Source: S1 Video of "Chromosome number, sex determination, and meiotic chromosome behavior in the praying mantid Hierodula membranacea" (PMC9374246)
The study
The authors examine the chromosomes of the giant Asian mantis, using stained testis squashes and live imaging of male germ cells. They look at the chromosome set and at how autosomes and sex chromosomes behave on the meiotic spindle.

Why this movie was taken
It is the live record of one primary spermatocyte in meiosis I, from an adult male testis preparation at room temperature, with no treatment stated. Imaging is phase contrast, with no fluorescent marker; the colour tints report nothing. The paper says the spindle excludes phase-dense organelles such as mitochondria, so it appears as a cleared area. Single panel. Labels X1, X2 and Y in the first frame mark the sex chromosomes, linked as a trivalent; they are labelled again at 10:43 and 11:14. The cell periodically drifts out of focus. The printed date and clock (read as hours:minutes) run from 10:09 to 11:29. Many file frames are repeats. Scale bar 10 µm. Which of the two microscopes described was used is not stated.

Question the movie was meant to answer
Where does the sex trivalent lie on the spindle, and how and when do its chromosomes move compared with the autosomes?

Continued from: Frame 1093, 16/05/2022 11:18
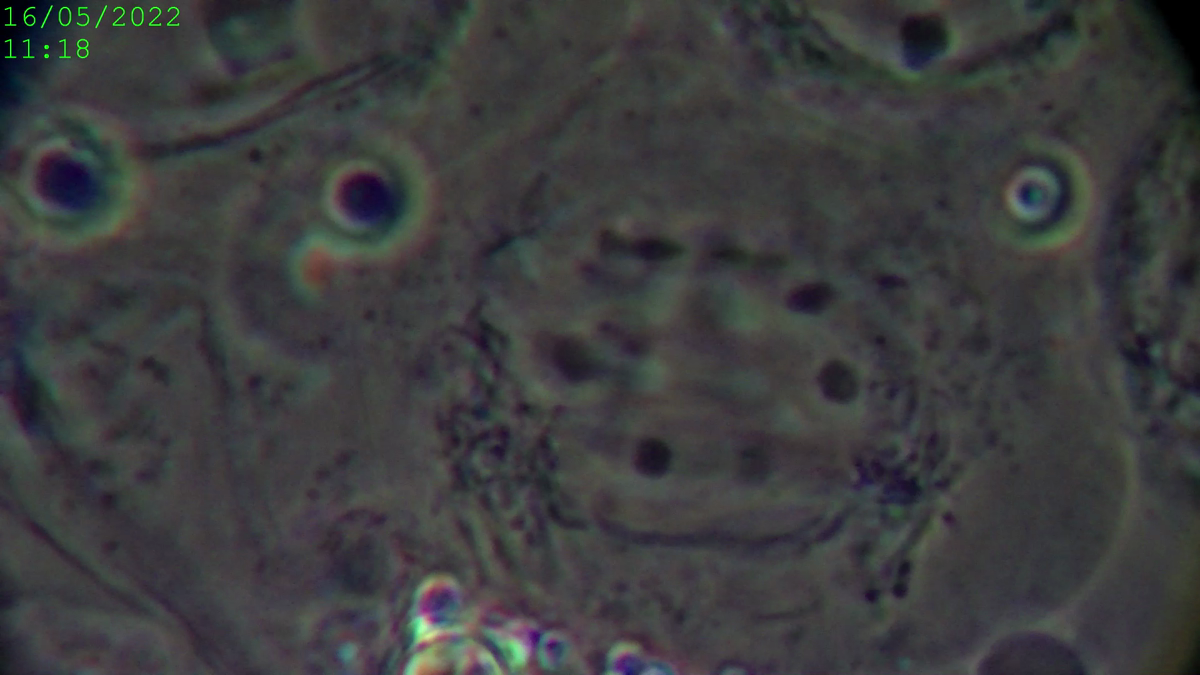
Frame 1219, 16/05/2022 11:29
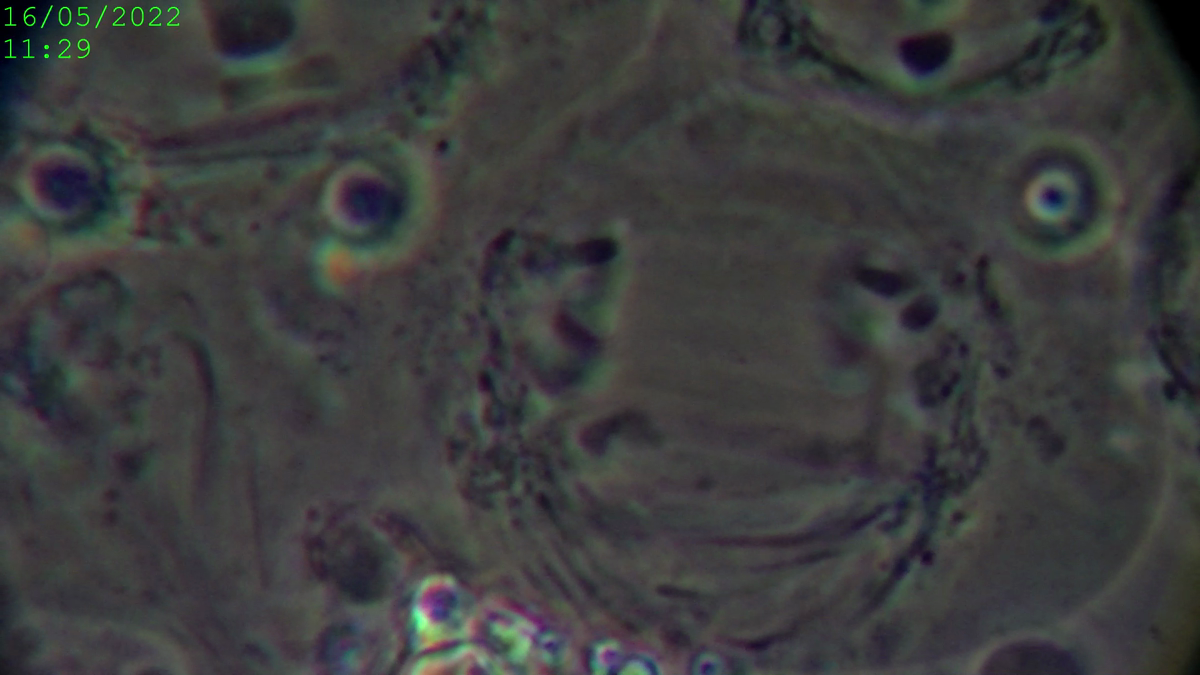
The spindle now carries the sex chromosomes and several autosomes into two polar groups, so anaphase I is well advanced. The two pairs that had just released at 11:18 part steadily. The rod's halves roughly triple their separation, from 4.5 to about 14.5 µm, and the other pair more than doubles, with each pair opening at a little over 1 µm per minute at first. X1/X2 and Y open at about 1 µm per minute too, from about 14 to 20 µm, so their smaller fractional gain reflects their earlier start rather than slower movement. They end level with or slightly poleward of these autosomes. The sex chromosomes therefore do not lag, and they keep the head start they had. Y fades mainly through focus.

No chromatin bridge crosses the cleared midzone, though faint axial streaks there are probably spindle fibres or membranes. The organelle caps are now roughly a tenth farther apart, so modest spindle elongation probably joins kinetochore-fibre shortening, although drift and focus limit that measure. Organelle threads bow along the flank, still spanning the spindle, which could help share mitochondria between daughters. No cleavage furrow is visible.

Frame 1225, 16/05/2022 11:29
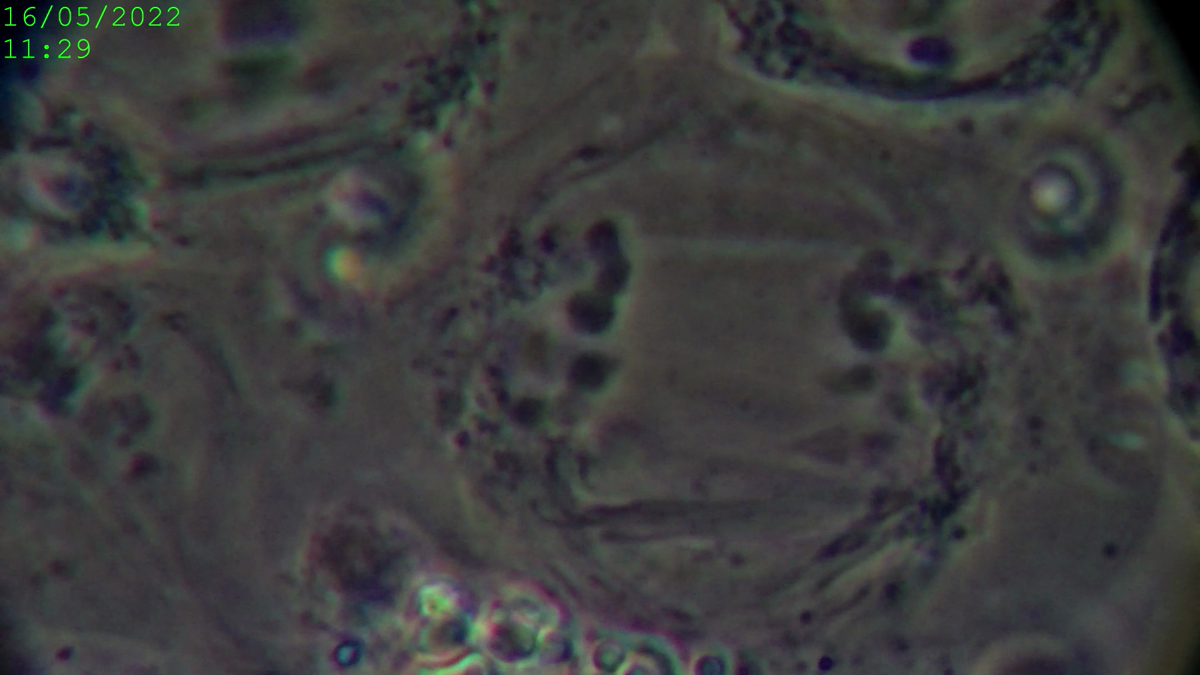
The spindle has carried its autosomes into two compact polar groups, and another focal level shows that this holds through more of the cell's depth. The change falls within one clock minute and neighbouring cells shift focus too, so it is not new movement. At one pole, several dense, rounded half-bivalents lie almost in a row across the spindle, as expected if their links released and they moved at similar times. The opposite group shows a curved dense body and a fainter one. That mismatch probably reflects chromosomes out of focus, not unequal segregation.

No lagging autosome or dark chromatin bridge crosses the midzone here. A pale axial line between the groups is more likely a spindle edge or membrane. The sex chromosomes cannot be picked out, so this level adds nothing on their timing.

Organelle threads still span the flank, the caps are no farther apart, and no furrow is visible: late anaphase I, before visible cytokinesis.

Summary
In this primary spermatocyte, opposed kinetochore attachments probably hold homologues under tension on a bipolar spindle until their links release. From 10:09 the sex trivalent lay along the spindle axis, X1 and X2 toward one pole and Y toward the other. Where the focal plane allowed, autosomal bivalents lay beside it at the equator. For about an hour nothing clearly separated: X2 and Y stayed about 7–8 µm apart, a dumbbell bivalent kept its chromatin strand (10:37–10:42), and a rod bivalent stayed whole (11:02–11:13). Many apparent rearrangements were focus changes, but the whole spindle did turn, by about 25° between 10:09 and 10:59. Y crept poleward from about 11:08, at roughly 0.4 µm per minute. By 11:14 an adjacent autosomal pair had parted too, perhaps starting near 11:12. The rod and another bivalent released between 11:13 and 11:18. All then opened at about 1 µm per minute, leaving two polar groups with no dark bridge across the midzone. The organelle caps barely separated until late, so chromosome-to-pole movement probably dominated, with modest spindle elongation added by 11:29. Phase-dense organelles surrounded the spindle throughout. No cleavage furrow appeared.

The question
Largely answered. The position is clear: the trivalent straddles the equator among the autosomes, X1 and X2 facing one pole and Y the other (labels at 10:09; 10:59; labels at 11:14). It is not set apart near one pole. Its parting is also clear: X1 and X2 move away from Y in the same anaphase as the autosomes, at similar speed, and without lagging. That agrees with the published conclusion for this species that trivalent and bivalents segregate together (cited in PMC11477388). Within that window the order is uneven: Y started a few minutes before the nearest autosomal pair seemed to spread, and five to ten minutes before the rod and another bivalent. Tilt and focus blur the first minutes, only a few of the bivalents can be followed, and this is one cell, so a regular lead of the sex chromosomes is not established. At 11:29 the last focal level does not identify the sex chromosomes.

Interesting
1. Chromosomes in one spindle released their links at different times over several minutes, with the sex chromosomes apparently first. The rod's later release is secure, since it was whole at 11:13 and split at 11:18. The pale gap before Y is not an early sign of this: it was already there by 10:13 and Y stayed put for nearly an hour. The link may be thin, or easily released. Fast z-stacks with a live DNA dye in many cells, or cutting the link by laser and watching for recoil, would test it.

2. The trivalent was aligned and apparently bipolar for about an hour before anaphase, even as the spindle turned. In a related mantid the Y kinetochore has a brighter microtubule bundle than either X, which could balance the two-to-one pull (PMC11477388). The wait could be ordinary metaphase or a checkpoint delay; its cause is unknown. Staining kinetochore tension or checkpoint proteins, pulling on the trivalent with a microneedle, or inhibiting Mps1 could separate these.

3. Thread-like organelles cap the poles and line the flanks, still spanning the spindle at 11:29. The sheath may share mitochondria between daughters or confine the spindle. I am fairly sure it persists, much less sure of its identity or function. A mitochondrial dye with a membrane marker would identify it, and local laser cutting or microtubule depolymerisation would test its role and what holds it there.

